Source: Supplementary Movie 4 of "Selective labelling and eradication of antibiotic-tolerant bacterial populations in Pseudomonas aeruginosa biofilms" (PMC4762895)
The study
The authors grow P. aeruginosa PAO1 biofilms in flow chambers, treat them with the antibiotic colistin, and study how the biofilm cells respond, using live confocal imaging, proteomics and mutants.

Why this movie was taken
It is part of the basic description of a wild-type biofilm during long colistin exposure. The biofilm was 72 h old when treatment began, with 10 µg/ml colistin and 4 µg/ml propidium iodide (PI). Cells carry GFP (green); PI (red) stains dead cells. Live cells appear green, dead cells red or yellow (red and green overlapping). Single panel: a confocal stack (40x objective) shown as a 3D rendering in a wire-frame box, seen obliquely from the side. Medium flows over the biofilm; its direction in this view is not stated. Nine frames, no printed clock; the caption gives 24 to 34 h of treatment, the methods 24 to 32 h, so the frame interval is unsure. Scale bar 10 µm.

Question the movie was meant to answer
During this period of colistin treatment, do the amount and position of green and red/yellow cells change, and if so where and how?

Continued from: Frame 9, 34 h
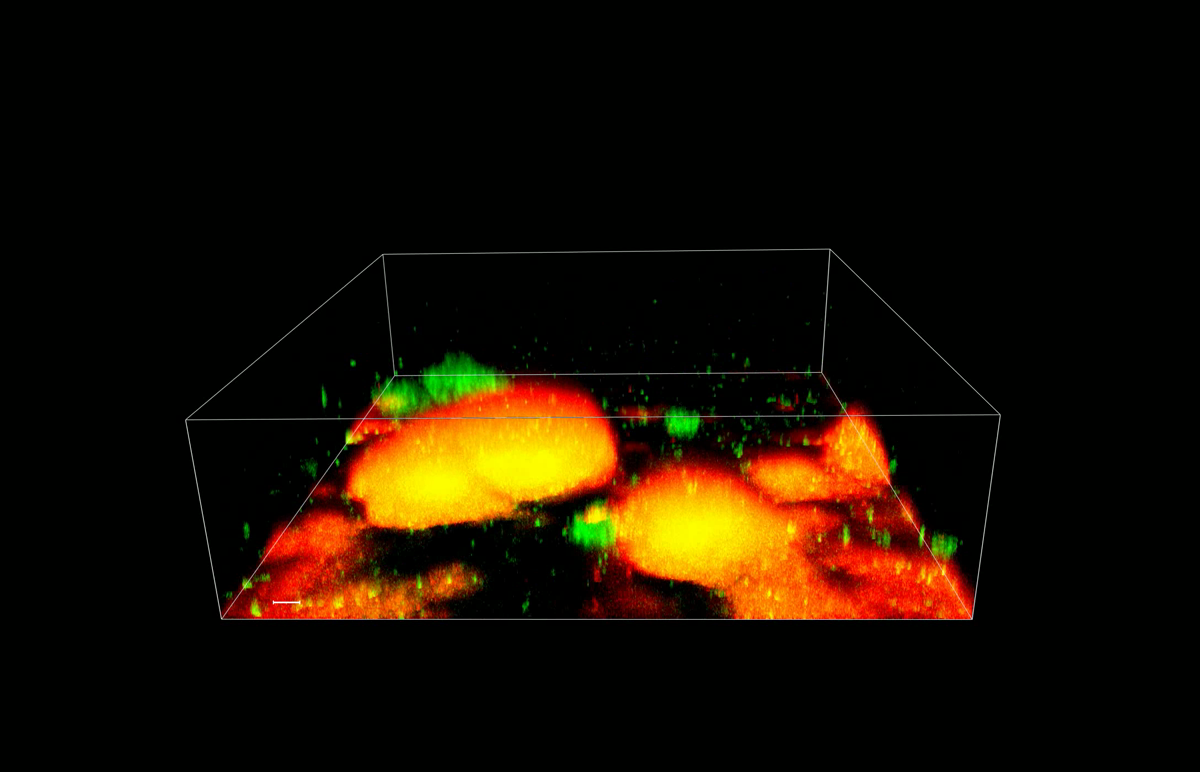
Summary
P. aeruginosa* biofilm cells are held on glass by matrix. Colistin attacks the lipid A-bearing outer membrane and then the inner membrane, admitting PI. By 24 h it had permeabilised most cells, yet a minority kept GFP without PI, so their membranes were probably intact. Between 24 and 26 h, survivors scattered over the channel gathered into a band beside the second microcolony, and the groups behind it and behind the largest microcolony tightened. From 28 to 34 h these became compact, rounded aggregates, further groups grew at the largest microcolony's foot and at the right-hand edge, and single live cells became more numerous on open surfaces. Matching this view with the paper's top view places the main aggregates roughly 20–30 µm above the base, so their apparent contact with the small dead aggregate is only along the line of sight. Pili-driven migration with some division probably explains the gathering, though attachment from the flow could contribute. The large dead microcolonies kept their form throughout, while the thin dead layer receded, fastest between 24 and 28 h and again from 30 to 32 h. (Times depend on the uncertain frame interval.)

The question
Yes, both amount and position change. GFP-positive, PI-negative cells move from loose scatter into dense aggregates behind the largest microcolony, in the channel and at the far group. The 24 and 26 h frames show this best, and 29–34 h show further compaction and more scattered live cells. The area of GFP without PI rises almost threefold in this view from 24 to 34 h, and more than fourfold in the top view by 33 h. Area is not a cell count, and brightening adds to it, but the live population very probably grows. The survivors lie beside the microcolonies and above the thin dead layer, not inside dead colonies; earlier work also found colistin survivors of this species at the biofilm surface, in a migrating population (PMC2270907). PI-positive microcolonies stay in place, while the thin dead layer loses over a third of its PI-positive area by 33 h. The movie answers clearly for position and direction of change, but not for cause: frames about an hour apart cannot separate migration, division, attachment and detachment, and saturated signal hides the colony interiors.

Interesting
First, the far aggregate moves as a unit, by roughly 10 µm between 25 and 33 h, and the mass behind the largest microcolony shifts a similar distance toward that colony, while dead landmarks stay put. This could be collective pili-driven movement, pushing by flow, or growth on one side with loss on the other. I am fairly sure of the shift, which both views show, and unsure of the cause. Minute-scale tracking in wild type and *pilA* mutants, with flow reversed, would test it.

Second, the thin dead layer erodes while the microcolonies persist, perhaps because thicker matrix protects them, or because survivors or lysis degrade thin regions. The loss of PI-positive area is clear in both views; the fall in GFP is less so, since bleaching could mimic it. Matrix and eDNA stains, with a DNase comparison, would help.

Third, the aggregates stand above floor that shows little or no label. Unlabelled matrix, or dead cells that have lost both signals, could be holding them up, which would fit survivors climbing onto the killed biofilm. Confidence in the height is fairly high, but in the support low. A matrix stain and optical sections would test it. The GFP-rich specks over the dead layer lie near the base instead, so they are not evidence of survivors settling on top of the microcolonies.

